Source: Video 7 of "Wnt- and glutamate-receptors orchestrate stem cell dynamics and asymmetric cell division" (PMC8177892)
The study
The authors knock out Wnt-pathway components or AMPA/Kainate-type glutamate receptor subunits in cultured mouse embryonic stem cells (ESCs), and study how single cells interact with a localised Wnt3a source and divide. Cytonemes are thin, specialised signalling filopodia.

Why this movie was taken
It is part of the description of cytonemes in receptor-knockout cells. It shows living GriA3/4dKO ESCs, which lack two AMPA receptor subunits (GriA3 and GriA4); the caption lists clones #1 and #2. Cells were plated for 4 h, stained with CellMask Deep Red (plasma membrane) and imaged on a spinning disk confocal (40x) every 10 s for 10 min. The methods mention no Wnt3a beads here. Images are inverted greyscale, so stain is dark. The file opens with a title card; yellow boxes mark regions shown magnified and contrast-enhanced. Printed time is min and s. Scale bar 10 µm. The order of clones is not confirmed from the frames supplied.

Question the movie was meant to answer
Do cells without these subunits form cytonemes, and what do any thin protrusions look like and do over time?

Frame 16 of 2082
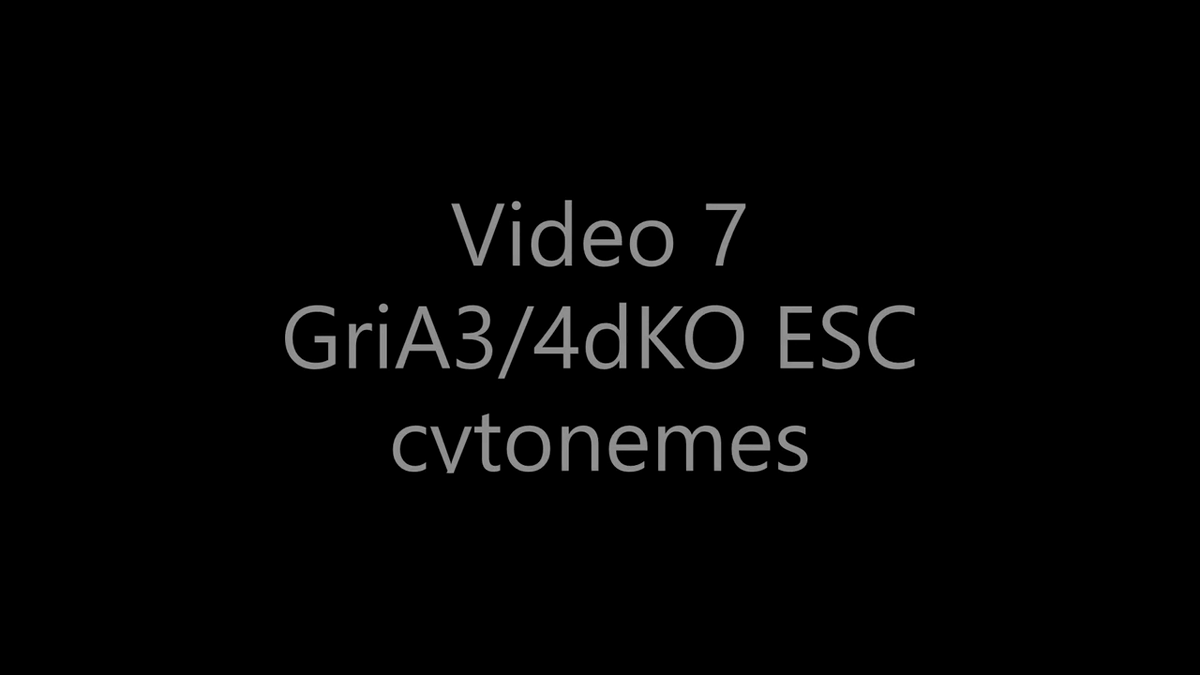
The system is the surface of single mouse embryonic stem cells that have had 4 h to settle, and the thin protrusions they send out to explore their surroundings. In filopodia generally, bundled actin filaments lengthen at the tip and push out a tube of plasma membrane, while retrograde flow and disassembly draw it back, so length reflects the balance between the two. Cytonemes are filopodia specialised for signalling; in other work they carry ligands or receptors and let a cell contact a distant source, such as a localised Wnt. AMPA receptors are tetrameric glutamate-gated cation channels built from GriA1–4 subunits. At synapses they depolarise the membrane and, depending on composition, admit calcium; in ESCs they could plausibly influence how a protrusion responds after contact.

These cells lack GriA3 and GriA4, so the movie asks whether protrusions still form, extend and retract without those subunits. CellMask marks plasma membrane, so it can reveal a protrusion's shape and movement, but not its receptors, calcium or Wnt signalling. With no beads mentioned, it probably tests protrusive behaviour without a localised ligand.

No cell is visible yet: this title card names the genotype and cytonemes, but whether the knockout cells make them remains to be seen.

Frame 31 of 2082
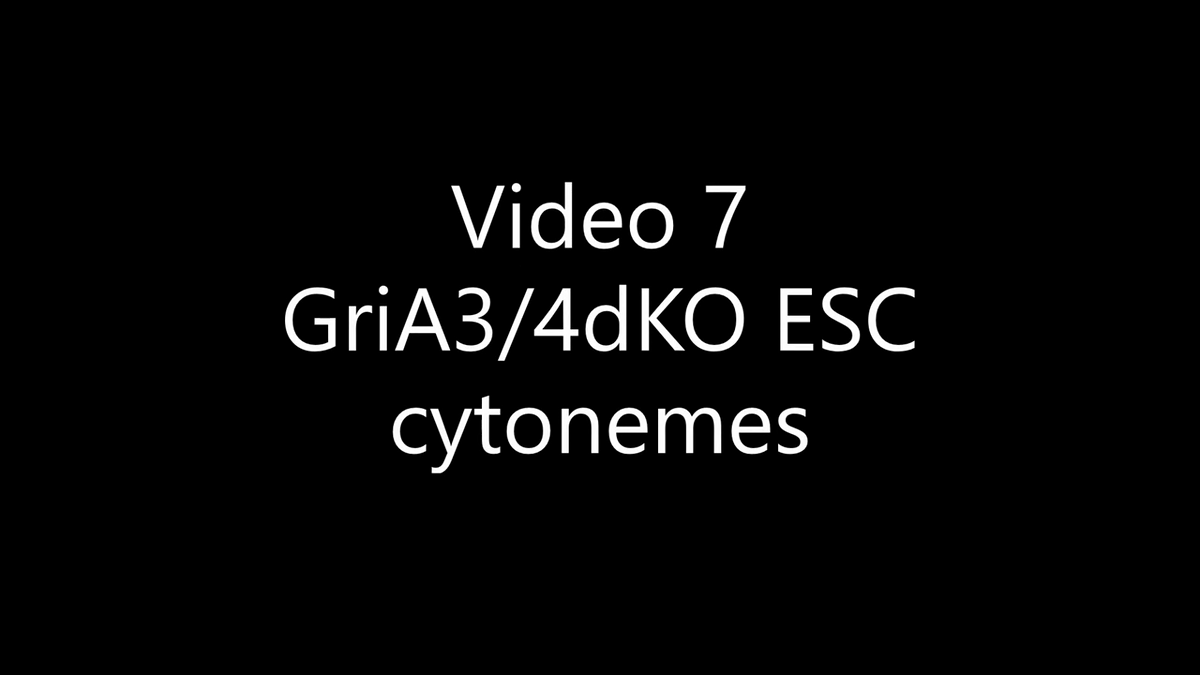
The knockout cells have still not appeared: only the title card is on view, so this interval gives no evidence about protrusions in either direction. The title's word "cytonemes" is the authors' classification. A membrane dye alone cannot separate a cytoneme from an ordinary filopodium or a retraction fibre, the thin tether left behind when a cell edge withdraws from an adhesion. Behaviour will help once cells come into view: a protrusion that grows outward from a stationary cell edge is being actively extended, whereas a thread that appears only as the edge pulls back is probably a retraction fibre.

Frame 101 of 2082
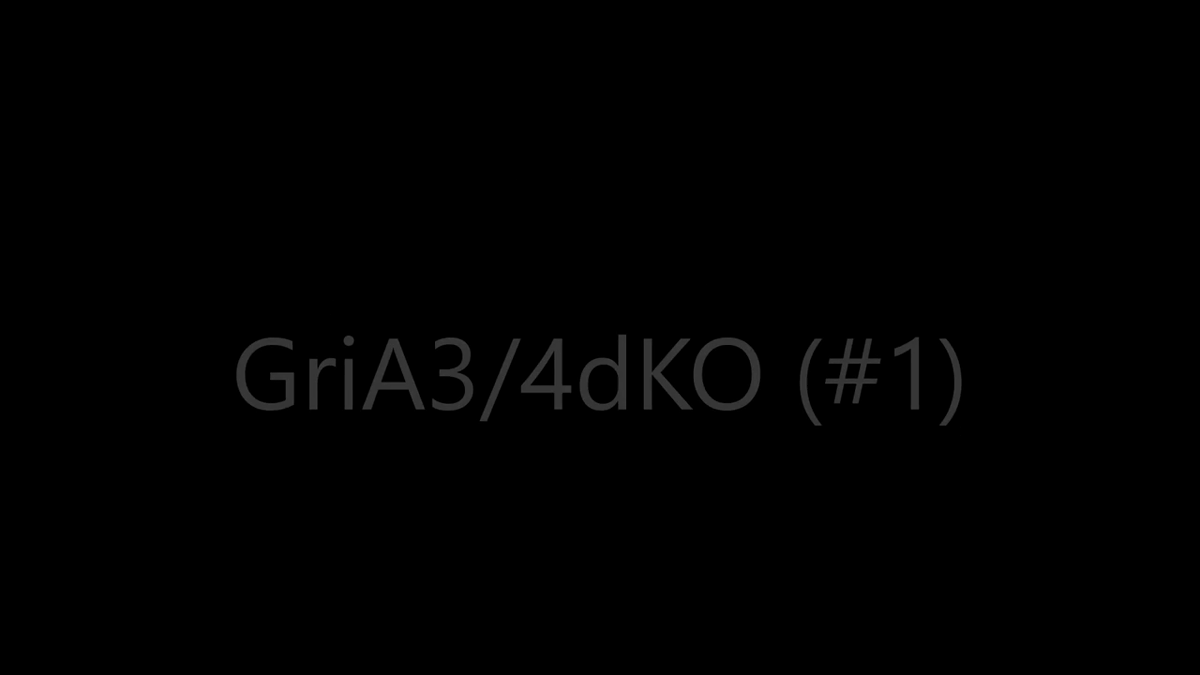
The cells coming up belong to GriA3/4dKO clone #1, as a second card now announces, but none is visible yet, so protrusion behaviour remains untested. The label does settle which clone comes first.

A knockout clone is normally the descendants of one edited cell, so its members share the intended mutations along with any off-target edits or inherited quirks in adhesion and growth. A protrusion trait seen only in clone #1 could therefore reflect that lineage, whereas one shared with clone #2 would more likely follow from losing GriA3 and GriA4, provided the clones arose independently and wild-type cells behave differently. Normal-looking protrusions would not show that AMPA receptors are dispensable, because GriA1 and GriA2, if these cells express them, could still assemble into working channels.

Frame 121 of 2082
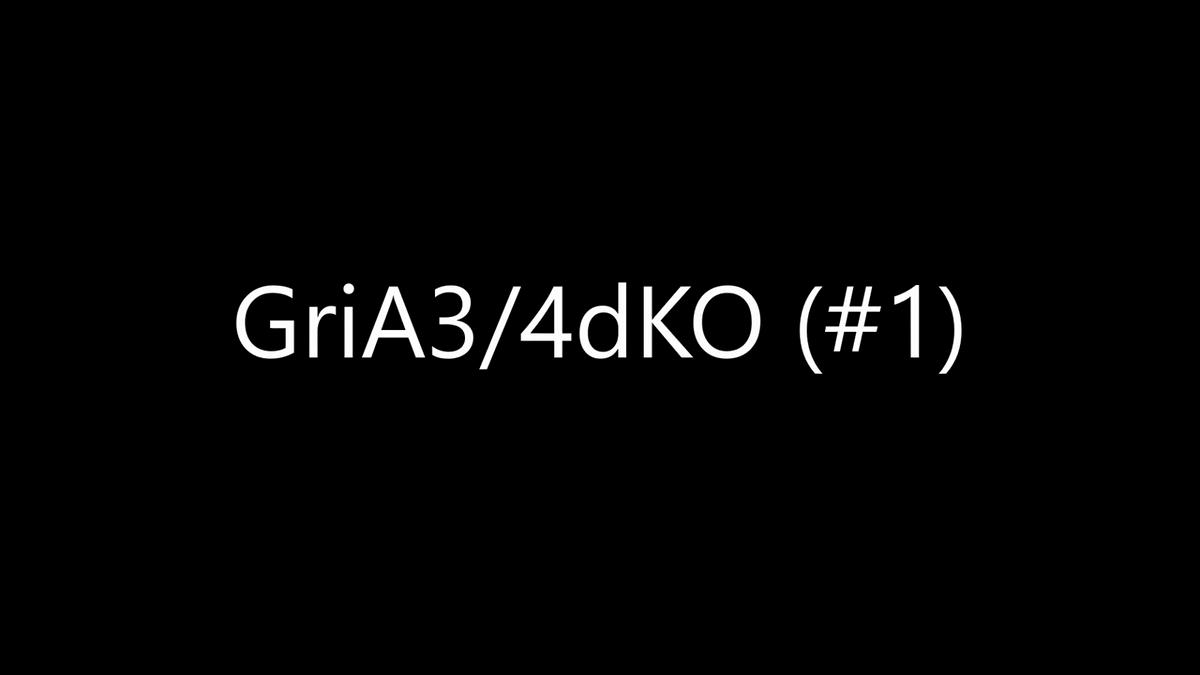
The clone #1 cells are still out of view behind their label card, so this interval shows nothing about how they behave, and whether they extend protrusions without GriA3 and GriA4 remains open.

When they appear, sampling will limit what can be read from them. In other cells, filopodia commonly lengthen or shorten by a few micrometres per minute, which would be a fraction of a micrometre to about a micrometre between images taken 10 s apart. Steady growth and withdrawal of a long protrusion should therefore be traceable, whereas brief tip flickers could be missed. Ten minutes should be enough to catch complete cycles of short-lived filopodia, but a longer-lived protrusion may be present from the first image to the last, leaving its origin and fate unseen.

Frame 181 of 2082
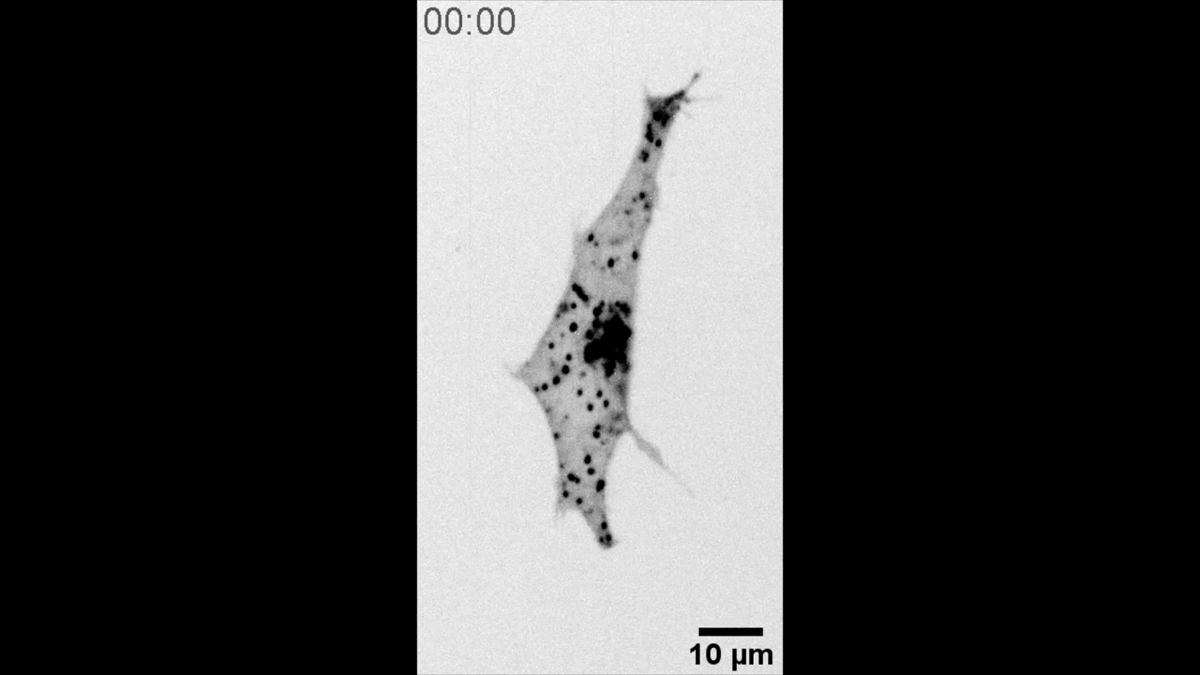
The first clone #1 cell is firmly spread and bears thin protrusions, so losing GriA3 and GriA4 does not prevent this cell from having them. It stretches about 75 µm end to end, and its edges curve inward between pointed corners, a shape usually produced when actomyosin tension pulls the cortex between adhesion sites. In earlier work on ESCs, cytonemes came as two long, actin- and tubulin-containing extensions at opposite ends plus thin, actin-only ones (PMC7132109), so the tapering narrow end may itself count as a large cytoneme rather than cell body. Short spikes fan from it, one with a thickened tip. From the opposite half, a process about 14 µm long leaves the flank, widening partway before tapering to a faint thread. That uneven width suggests membrane or cytoplasm extending into it, but at 00:00 it could be a growing cytoneme or a retraction fibre.

CellMask also fills many internal spots and a dense central cluster, so it is not purely a surface marker: the cell has probably endocytosed stained membrane and gathered it in endosomes near the nucleus. Spots crowd both narrow ends too, as expected if membrane traffic runs along microtubules there.

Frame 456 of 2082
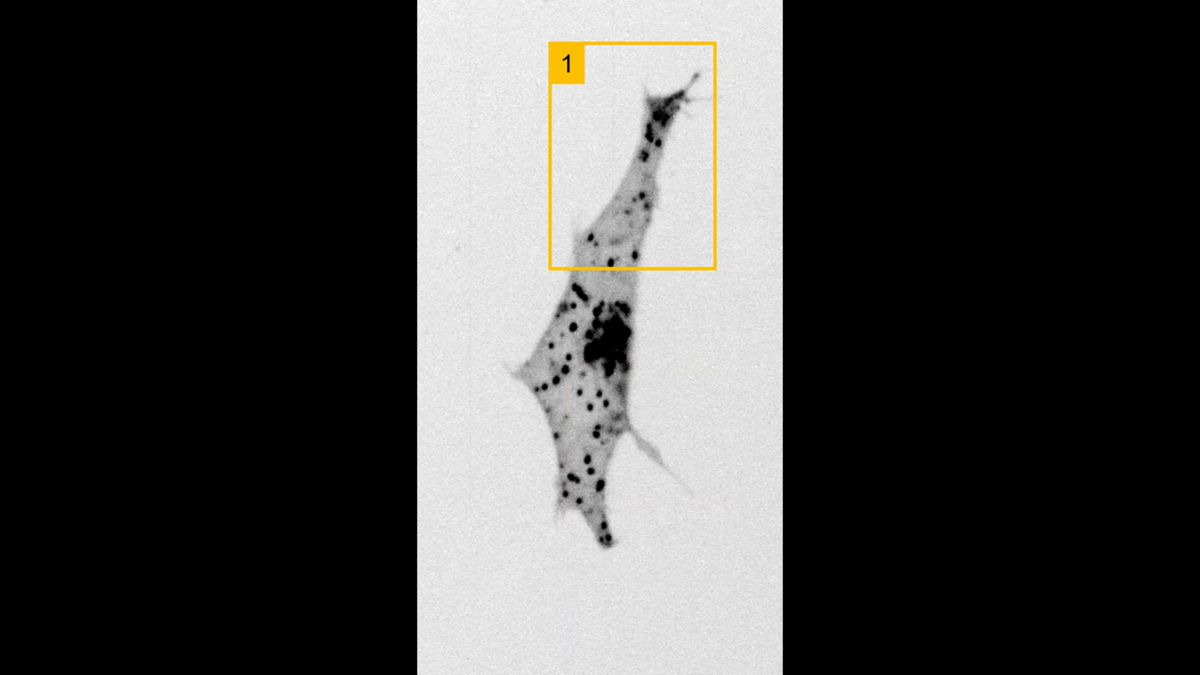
The clone #1 cell actively remodels its long flank protrusion while its body stays in place. The process lengthens from about 14 to 30 µm in the first 2 min 10 s, roughly 7 µm per minute, from a nearly fixed corner. That favours growth at the tip over a retraction fibre, and the speed is similar to filopodia in other cells (about 10 µm per minute with myosin-10, PMC10790087). By 03:00 the thread has kinked and folded back, and by 05:00 its base has spread into a sheet. At 07:40 a shorter, tapered process stands on the broadened base; it reaches about 19 µm near 08:40 and has shrunk again by the end. Parallel actin bundles probably support the thread, while branched actin could drive the sheet.

The opposite flank makes its own long thread: from about 02:10 the broad shoulder extends one that reaches some 14 µm by 04:00, swings, bends and is a stub soon after 05:00. The spike fan at the narrow end is gone even sooner, within the first minute. Stained endosomes rearrange around the persistent central cluster. Protrusion dynamics therefore survive here without GriA3/4, although signalling function remains untested. The boxed view returns to 00:00, so the restored spikes are not regrowth.

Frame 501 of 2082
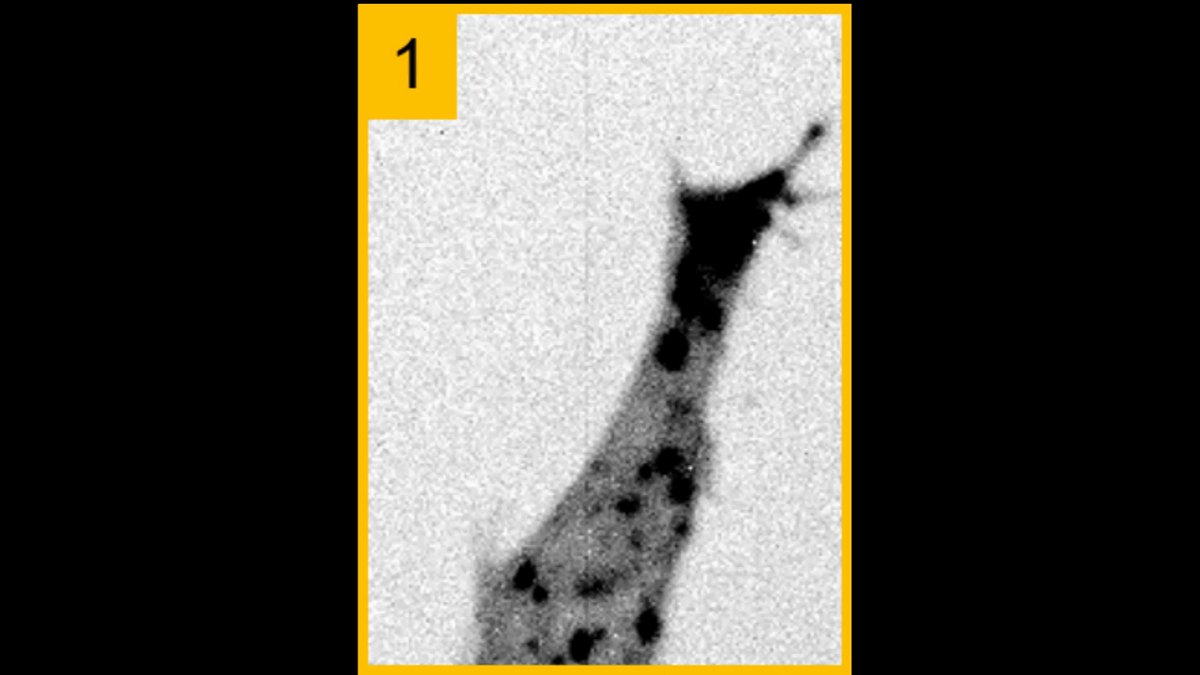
The clone #1 cell has not visibly moved on: its endosomes and spikes match the 00:00 arrangement, so the magnified replay adds detail of one moment, not new behaviour. Its narrow end carries several distinct protrusions. A spike roughly 4 µm long ends in a stained bulb, a finer one leaves the same corner, and fainter threads emerge beside it and at the opposite corner.

The bulb contains more membrane than the shaft, perhaps a vesicle, a folded tip or a tip swelling. CellMask cannot show whether it holds receptors. The edge curves inward between the spiked corners, consistent with cortical tension between adhesions, so some spikes could be retraction fibres as easily as outgrowing filopodia. The terminal endosomes merge into one mass here because contrast is enhanced. That enhancement should help test whether the earlier loss of this fan was true withdrawal or merely faint threads escaping detection.

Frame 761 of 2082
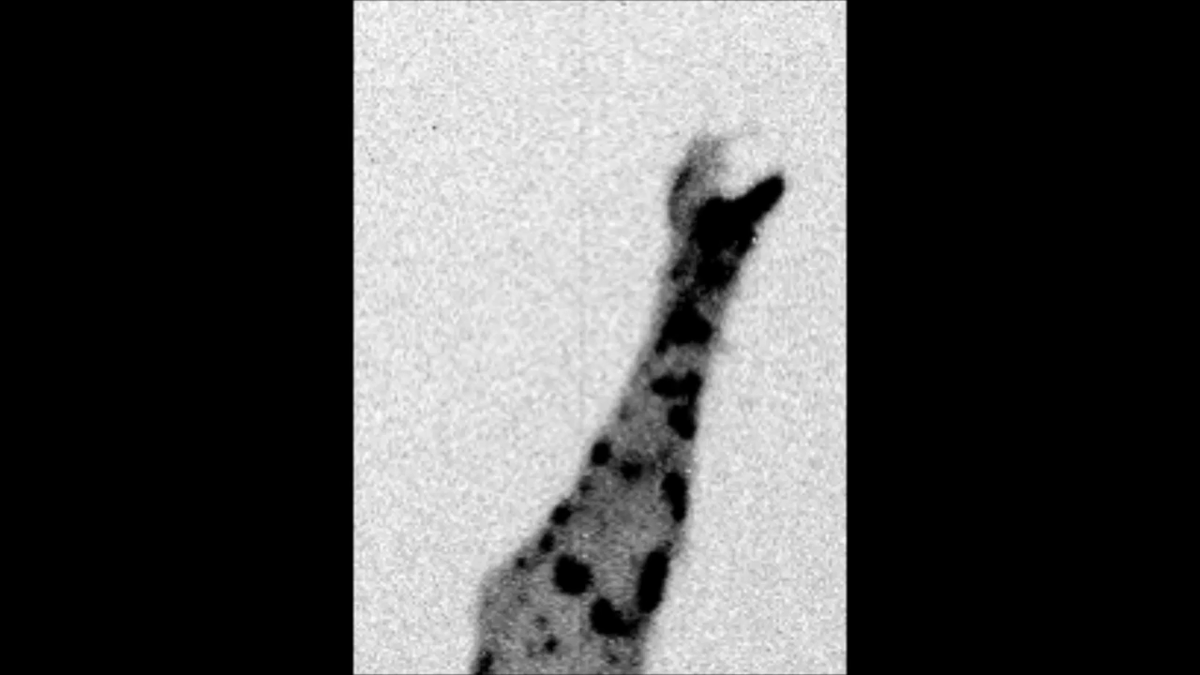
The clone #1 cell swaps thin spikes for thicker structures at its narrow end while its body stays put. The bulb-tipped spike shortens and thickens within about 40 s, and its bulb is taken up into a thick, stain-filled finger on the same corner. This is direct evidence of withdrawal, probably by retrograde flow, rather than of a move out of focus. The finger shortens slightly in the next minute, then persists. The neighbouring threads disappear over the same time. At the opposite corner a pale veil appears beside the cortex after about 06:00, then projects about 4 µm forward between one or two images near 08:20, with faint threads at its rim. That is too fast for ordinary sheet growth, so a branched-actin ruffle has probably flipped forward into view.

The broad shoulder sends out a thin, gently curved thread that reaches about 14 µm, sweeps through a wide angle while growing, and lasts about 3 min before shrinking to a stub. Because the shoulder did not retreat, this favours an outgrowing filopodium over a retraction fibre. Sweeping and bending like this occur in filopodia of many cell types, mouse ESCs included, when their actin shaft twists (PMC8960877).

Endosomes keep relocating, and the packed terminal mass splits into patches along the neck, probably through microtubule-motor transport. This cell therefore still builds and removes long, thin protrusions without GriA3/4.

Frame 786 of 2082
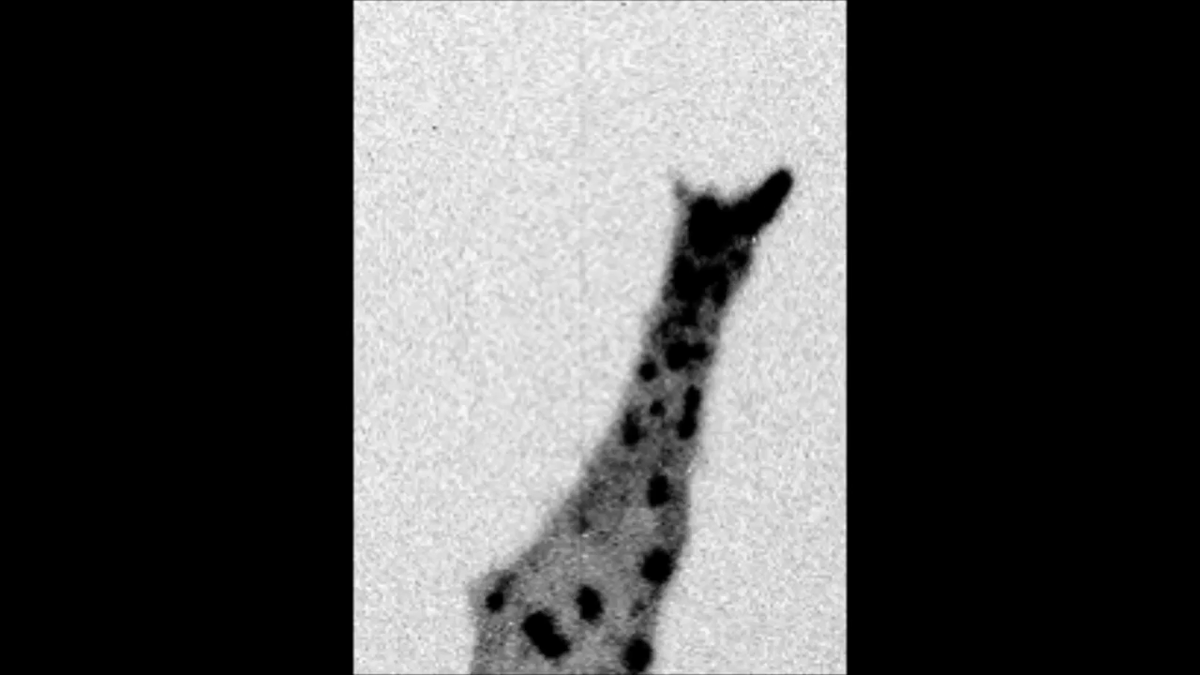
The clone #1 cell takes down the veil at its narrow end, leaving a short, pale spike at that corner. The spike stays as the sheet around it withdraws, so it is more likely a surviving actin bundle or retraction fibre than a new outgrowing cytoneme. During the collapse, a second small veil with pointed edges flares from the neck flank just behind, then folds back. Local bursts of branched actin probably drive these sheets, each ending as assembly gives way to retrograde flow and disassembly.

The thick finger on the other corner barely changes length while the veil beside it collapses, so the two corners are controlled independently. Its dense stain suggests packed membrane, perhaps endosomes, which sets it apart from a thin cytoneme.

The broad shoulder sharpens to a point but regrows no long thread. Endosomes keep reshuffling along the neck, with no clear net direction, consistent with two-way motor transport.

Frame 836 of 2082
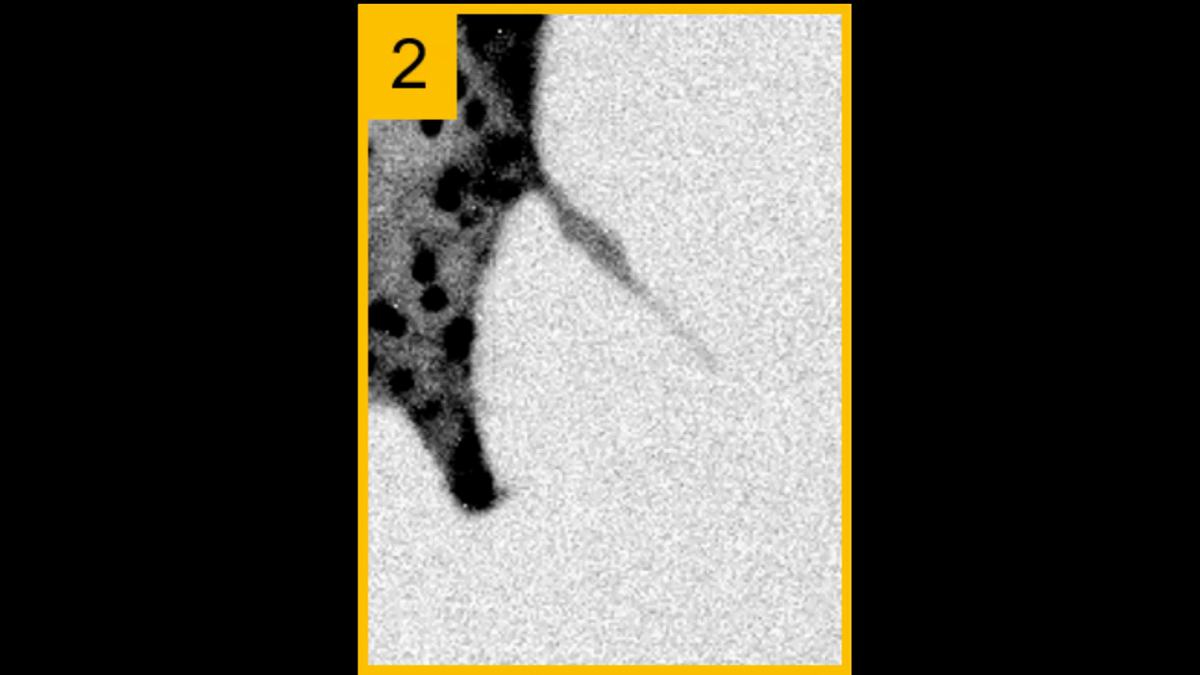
The replay has returned clone #1 to its starting state, so the spikes back at its narrow end are not regrowth; the new information is the anatomy of the flank protrusion. It leaves a pointed corner through a narrow neck, swells into a spindle about 5 µm long, then tapers to a thread that fades about 15 µm out. Even at enhanced contrast no longer thread appears, so the later lengthening to about 30 µm was probably real growth, unless the distal part began out of focus.

The spindle stains evenly and holds none of the dark endosomes crowded at the corner behind it. It is therefore more likely a small membrane fold or cytoplasm-filled widening, perhaps with branched actin, than packed vesicles. The cell edge curves inward on both sides, suggesting that the corner is adhered and under tension, so a retraction-fibre origin remains possible at this moment. The blunt lower pole bears only a tiny spike.

